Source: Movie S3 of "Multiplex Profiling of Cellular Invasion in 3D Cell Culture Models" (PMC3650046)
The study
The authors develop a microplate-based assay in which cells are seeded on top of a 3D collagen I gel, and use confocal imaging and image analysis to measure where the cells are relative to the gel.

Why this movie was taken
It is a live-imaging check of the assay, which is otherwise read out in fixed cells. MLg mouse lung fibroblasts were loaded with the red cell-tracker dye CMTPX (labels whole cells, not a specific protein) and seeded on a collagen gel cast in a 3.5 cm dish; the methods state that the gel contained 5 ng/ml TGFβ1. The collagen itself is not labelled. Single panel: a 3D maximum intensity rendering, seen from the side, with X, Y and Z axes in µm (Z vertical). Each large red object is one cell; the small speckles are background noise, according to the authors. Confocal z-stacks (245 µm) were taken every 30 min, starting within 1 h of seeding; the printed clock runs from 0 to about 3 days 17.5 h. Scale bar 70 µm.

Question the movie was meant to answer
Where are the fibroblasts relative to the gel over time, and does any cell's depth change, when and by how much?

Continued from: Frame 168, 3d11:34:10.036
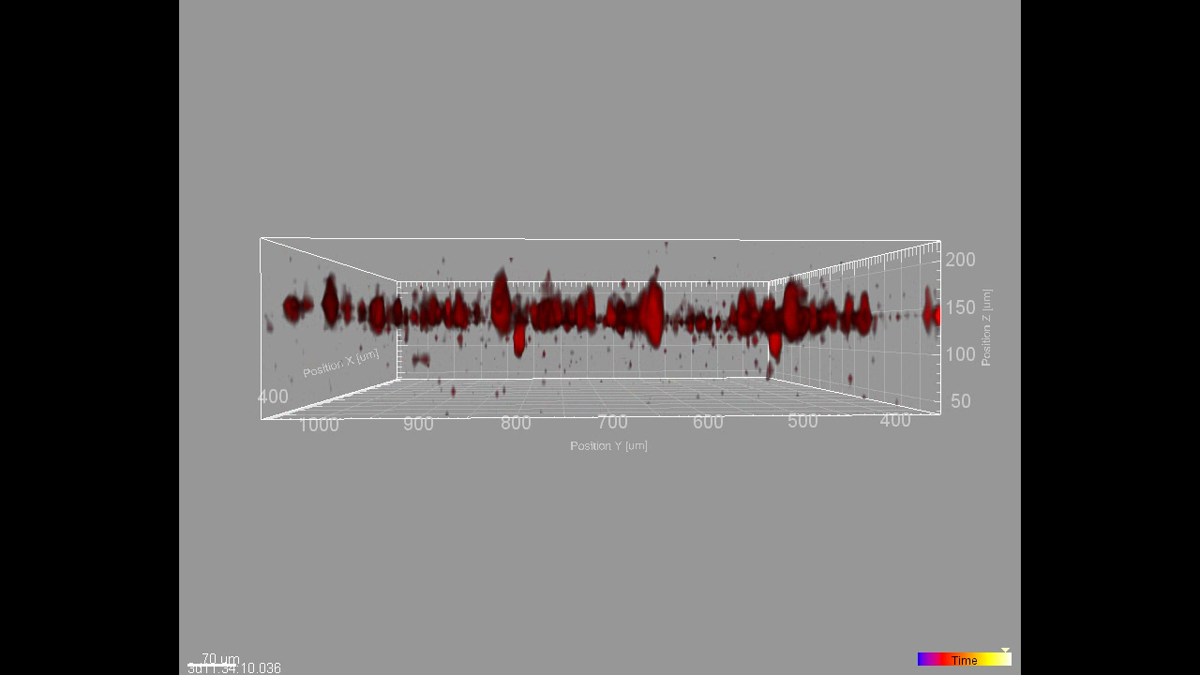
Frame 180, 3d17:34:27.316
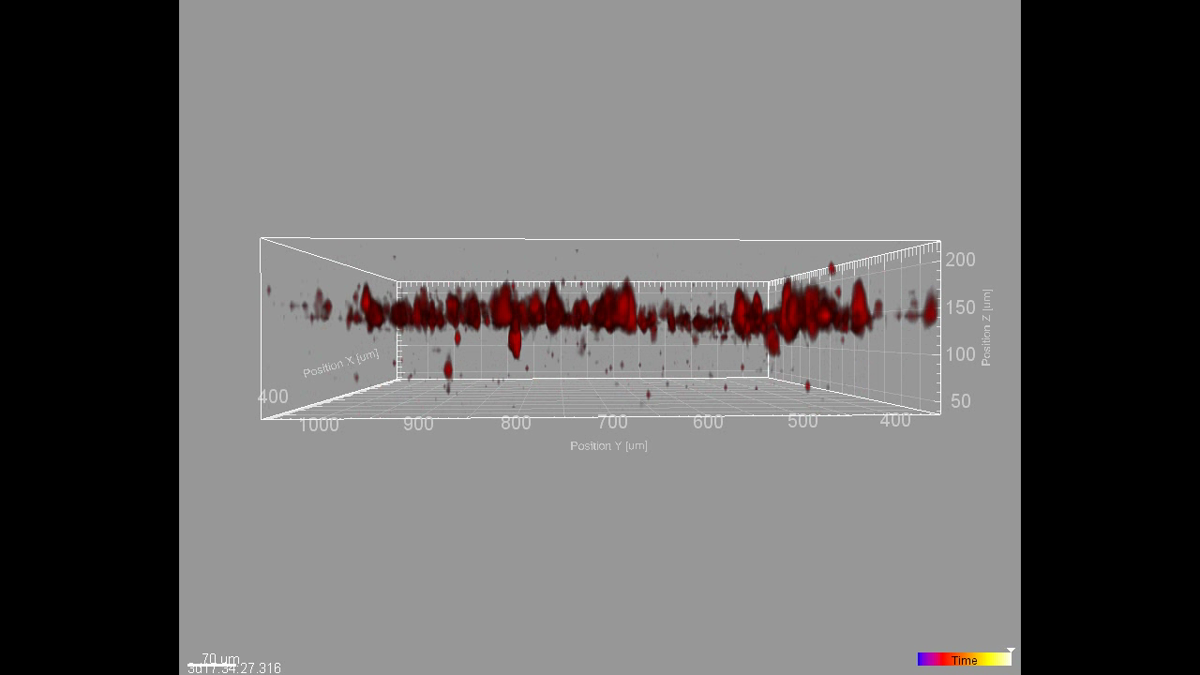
The fibroblasts end the recording as a largely surface population with a few reversible entries. The small body near Y 893 fades and brightens as it shifts, then, in the last 2 h, becomes a compact, narrow body near Y 868–871 at roughly Z 73–95 µm, clear of the layer. If it is the same object as before, this favours a living cell over a remnant, and it crawled sideways before gaining depth late. It probably re-gripped fibres through integrins and contracted, concentrating its CMTPX.

The entry near Y 800 still hangs to about Z 97 µm, so its rear is probably held at the surface, while the one near Y 530 shortens slightly to about Z 100 µm. The small body near Y 860 at about Z 110–115 µm is the one that parked there on the second day: it has moved only a few micrometres in more than two days, so it is either a cell locked in place or a remnant. On the surface, a cell near Y 985 brightens and swells upward briefly, then lowers; rounding fits, but division is unresolved. The layer is now thin, sparse and dim, with its tops near Z 160 µm and its edge near Z 129 µm; flattening, spreading out and loss of CMTPX could all contribute. Invasion is therefore rare, local and stepwise, and TGFβ1's contribution remains untested here.

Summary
MLg fibroblasts settle on the collagen, flatten and crawl, and a few later push into it. During the first 5 h most cells lose height from above, consistent with spreading. Through 13 h they rearrange without entering. From about 1d16:00 the layer thins again, to roughly 60% of its second-day height by the end, and becomes patchier; further flattening and loss of CMTPX cannot be told apart.

The first dye-filled projections appear below the layer at about 15–16 h, then stall. Later entries proceed by probing, pausing, moving sideways and sometimes withdrawing. The clearest advance runs from 1d14:30 to 1d21:30: one cell lengthens downward, waits, then its rear follows. Its deepest tip lasts one frame; the body then fades and re-forms near the same place several times over the next day and a half. At 3d17:34 most cells remain at the surface, with a few bodies or projections below.

The likely machinery is known from other work and not imaged here: adhesion to collagen, actomyosin contraction and MT1-MMP cleavage, with the nucleus limiting passage through pores, as shown in cancer cells (PMC6015082). Integrins are the usual candidates for grip, but in human synovial fibroblasts collagen invasion needed the collagen receptor DDR2 and not β1 integrin (PMC5399112). TGFβ1 promotes contraction of human lung fibroblasts (PMC8080347), but no untreated comparison is shown.

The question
The movie answers this partly. Most fibroblasts stay in the surface layer, whose lower edge moves from about Z 143 µm at the start to 135 µm after a day and 129 µm at the end. No invasion is visible at 0d00:00. By 16 h shallow projections reach about Z 105–110 µm, and by 1d08:30 one reaches about Z 100 µm. The deepest cell reaches Z 60–65 µm at 1d21:32, roughly 70 µm below the layer's edge, and is back at about Z 73 µm half an hour later. Separate bodies are visible at 2d05:02 and 3d17:34.

Local descent is clear; exact depths and cell counts are not. The gel surface is unlabelled and cells overlap. The layer's edge lies near eye level in this view, so its depth reads much the same at any X, but a body below it and farther back looks shallower, and its sideways travel shorter, than it is. Depths read on the front axis are therefore minimum depths. A body parked near Y 855–860 from 1d11:30 keeps its depth to the end, so focal drift or sinking gel is unlikely to explain the later entries.

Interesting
1. Invasion looks stepwise and reversible, with front extension preceding rear descent (1d14:30–1d21:30). This could mean nuclear passage or rear release limits progress. Confidence is moderate for the steps, low for the cause. Nuclear and membrane labels in tracked 3D stacks, with myosin or MMP inhibition, would test it.

2. Bodies travel sideways at nearly constant depth at about 10–15 µm/h: one from Y 812 to 854 (1d08:00–1d11:30), another from Y 867 to 940 (1d11:30–1d17:30), and projections that crawl out and back. Fibres near the surface may guide cells horizontally; in 3D collagen, fibre alignment predicts motility of embedded cancer cells (PMC4589685). Confidence is high for lateral movement, low for guidance. Collagen reflection or second-harmonic imaging, and gels with altered fibre alignment, would test this.

3. Some entries last for days without committing. One projection can be followed in every frame from 16 h to the end, wandering between about Y 757 and 807 and never leaving the layer; the Y 855 body stops dead after crawling 40 µm; the body near Y 670–690 comes and goes. Persistent cells that stretch out of sight and contract explain this better than repeated use of opened paths, but X is collapsed, so exchange between cells is possible. In the study's fixed example, an embedded fibroblast has a compact nucleated body with two thin processes, the kind of shape that would nearly vanish here when stretched. Confidence is moderate for persistence, low for its cause. Sparse multicolour labelling with collagen imaging, with and without MMP inhibition, would test it.

